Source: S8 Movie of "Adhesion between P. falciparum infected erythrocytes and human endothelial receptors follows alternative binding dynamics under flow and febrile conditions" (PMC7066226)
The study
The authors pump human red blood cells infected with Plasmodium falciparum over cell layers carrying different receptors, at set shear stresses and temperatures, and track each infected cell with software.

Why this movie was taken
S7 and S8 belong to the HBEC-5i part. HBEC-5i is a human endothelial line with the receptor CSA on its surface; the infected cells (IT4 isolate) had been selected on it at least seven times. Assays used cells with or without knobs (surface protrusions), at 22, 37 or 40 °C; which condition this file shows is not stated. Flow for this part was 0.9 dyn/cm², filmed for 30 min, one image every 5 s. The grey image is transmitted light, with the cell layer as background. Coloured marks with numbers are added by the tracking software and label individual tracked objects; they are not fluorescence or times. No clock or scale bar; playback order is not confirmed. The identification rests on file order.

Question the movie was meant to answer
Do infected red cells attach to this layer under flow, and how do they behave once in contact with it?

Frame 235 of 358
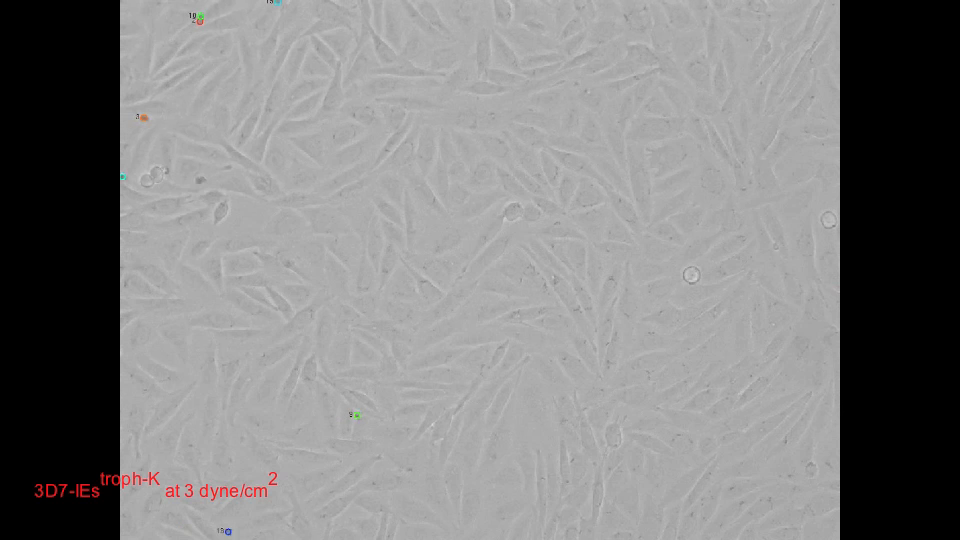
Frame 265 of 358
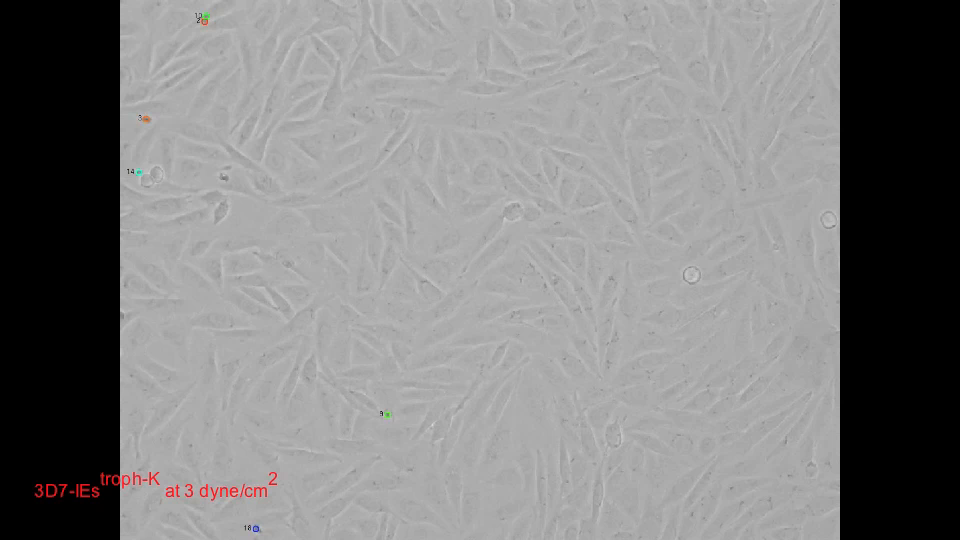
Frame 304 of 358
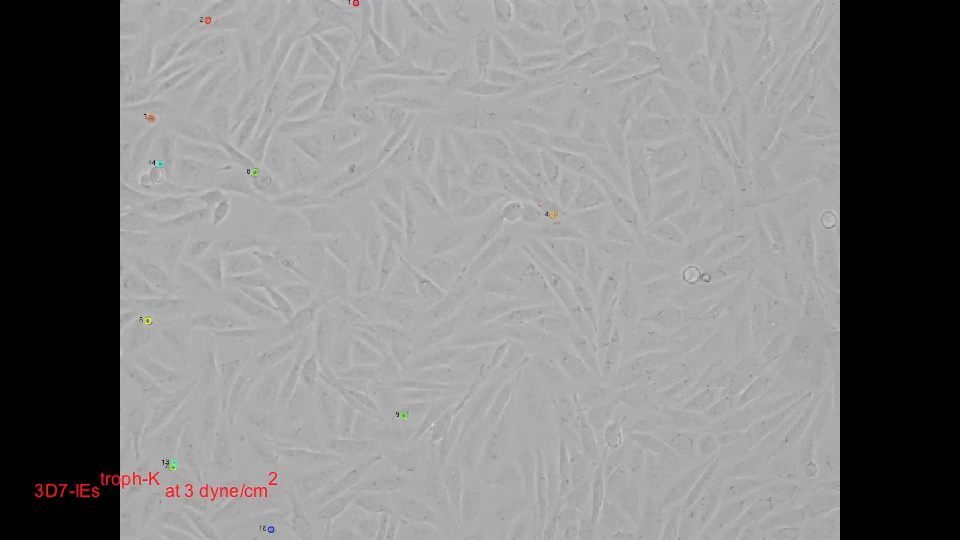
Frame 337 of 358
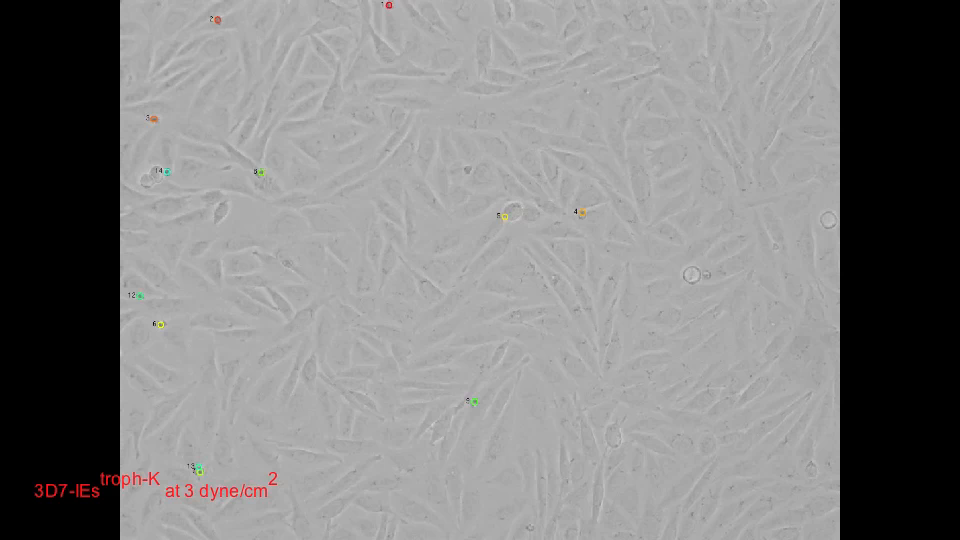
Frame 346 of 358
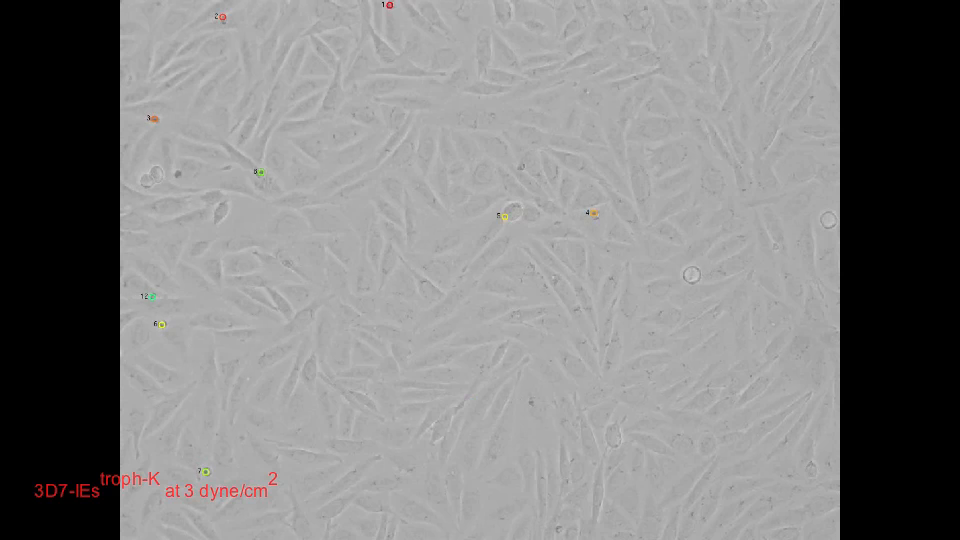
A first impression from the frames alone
One cell goes through fast entry, gradual braking, a long hold and then accelerating release. The frames show this cell cover about seven to nine of its own diameters between 225 and 235. It then takes ever shorter steps and stands almost still from about 255 to 296, roughly 14 recorded images. It moves off again with growing steps (304, 307) and has lost its mark by 317. The notes saw only the slowing and reported no tracked cell letting go. Braking over several images fits bonds being added one after another, and the accelerating exit fits load passing to fewer bonds as each breaks (inference). If so, adhesion is a reversible cycle within one cell, and the hold time is a measurable bond-cluster lifetime. A ridge in the layer or a flow change could give the same trace.

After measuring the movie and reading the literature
Infected red cell rolls, pauses, rolls on
One malaria-infected red blood cell rolls over a cell layer, almost stops for about 90 seconds and then rolls on without leaving the layer; about half of the other marked tracks in the film (7 of 15) also mix pauses with clear steps, and the reported "release" is mainly the tracking software losing its mark.

What could not be tested comes first. There is no receptor block, inert particle or fast imaging, no CSA movie was tracked, and no other cell crosses the place of the hold. The cause of the hold is therefore open.

The film is not the CSA/HBEC-5i assay. Its label reads 3D7, trophozoites without knobs, 3 dyn/cm2, which the paper assigns to CD36-bearing CHO cells and Movie S1. The authors report rolling and flipping there, so uneven motion is expected.

The first reader was right that one cell comes in fast, nearly stops and moves off. It enters at 21 um per 5 s and then creeps 8.5 um in 90 s (frames 249-303), about one cell diameter.

The shape and ending were misread. Steps on the way in run 21, 12, 14, 7.5, 6.5, 23, 10, 4, 1.6, 4.8 um, so only a part of the braking is smooth. The exit is irregular. The mark vanishes at a 33 um jump, but a single body continues in the same lane, almost stops again near frames 345-351 and is still there at frame 357. The apparent release is mostly a tracking gap, although brief detachment within the largest steps is possible.

Similar pauses are common but not universal. Bounded holds occur in 10 of 16 tracks here, 24 of 50 at 2 dyn/cm2 and 38 of 63 in the knobby film; 8 of 16 here also have steps of 4 um or more. Tracks can be pieces of one cell. This hold is the longest of 18 in its film, an extreme case.

If bonds were regularly added and shed in a resolvable order, ramps should flank holds. None of 18 holds here followed strict braking and 1 of 19 preceded strict acceleration, no more than in shuffled data. This excludes common ramps only. Against my reading, strict braking in the knobby film, 6 of 110, exceeds chance even after local shuffling; acceleration does so inconsistently.

A flow change is not excluded. Tracks in the films move partly in step (p=0.067, 0.036, <0.001), and three of five neighbours sped up at this cell's exit, but its own correlation with them was weak (rho 0.17, p 0.21).

The source probably plots this segment in Fig 2A and gives distance and mean speed, not holds; its one image supplement shows no flow tracks. Timing reversible adhesion on ICAM-1 and CD36 as a bond-cluster lifetime is already published, as is oscillating trophozoite speed. The best reading is ordinary stop-and-go rolling with an overread ending.

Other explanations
1. Graded bond addition, then load shedding (first reader), about 7% as a distinct resolvable sequence. Against: this cell's steps are not monotonic; 0 of 18 holds here follow strict three-step braking (null 1.8%) and 1 of 19 precedes strict acceleration (null 2.1%, p=0.27); MOESM1 2 of 50 (p=0.07) and 1 of 50 (p=0.44). With only 18 holds, the test excludes common ramps, not rare ones; artificial ramps put before 30% of holds were detected at 22-36%. For: in knobby MOESM2 strict braking is rare but exceeds a local 12-step shuffle at three thresholds (5 of 123, 6 of 110, 3 of 103; p=0.005 or less), which goes against my earlier idea that slow trends alone explain it. Acceleration there is inconsistent (3 of 121 p=0.08; 2 of 110 p=0.03; 0 of 99 p=1). Track synchrony in that film (p<0.001) leaves flow changes as a cause.
2. Flow change, about 12% as main cause. For: other cells' mean step was 1.2 um at entry, 0.9 in the hold and 2.2 at exit; the y 413 track sped up from 0.7 to 5.4 um at the same time; synchrony p=0.067 here, 0.036 in MOESM1, <0.001 in MOESM2 (earlier scale for this film). Against: correlation with the others rho=0.17, circular-shift p=0.21; of five comparable tracks three sped up, one was flat, one slowed. Only 3-8 comparison tracks: not excluded.
3. Ridge or local receptor patch: no other cell crosses the spot in this film or in MOESM1, which shows the same field (r=0.83). Untestable.
4. Mark passing between two cells, under 5%.
5. Reversed playback, about 5%. Track numbers run lowest in the last images, which could suggest reversed order. Against: cells accumulate through the film, and its last images match MOESM1's first best (r=0.93), as expected with shear lowered from 3 to 2; that match alone is time-symmetric.

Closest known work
Nearest: PMC5482833 (opened). Infected cells on ICAM-1 and CD36 coated channels were timed from becoming stationary until moving again, and modelled as multiple-bond cluster lifetime. Same: the reversible hold and the measurement proposed. Differs: coated channels, low shear, rolling excluded, adhesions over 2 min left out. Left as new: only hold times inside a rolling track of knobless cells on CD36 cell layers at 3 dyn/cm2, here one 90 s case and 18 holds, without mechanism.
PMC6269544 (opened): trophozoites flip with oscillating velocity; sharp velocity peaks were frequent in sickle-trait cells; schizonts roll more evenly. Differs: endothelial cells, fluorescence tracking.
PMC7066226 (source, opened): rolling and flipping on CD36, no hold-time analysis.
PMC7013535 (abstract only): model of catch-bond rolling in shear flow.

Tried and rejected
Flow synchrony (weak for this cell, not excluded). Site-specific stall in the same field of MOESM1 (no cell passes: untestable). Mark swap (not supported). Braking and acceleration tests with whole-track shuffle, local shuffle, three thresholds and positive control (no excess in this film; braking excess in MOESM2 survives). Exponential hold times: not fitted, 18 holds are too few, and MOESM1 has a long tail up to 250 s. A first scale of 585/828 came from the stretched contact sheet; the main-film holds were recomputed after registration.

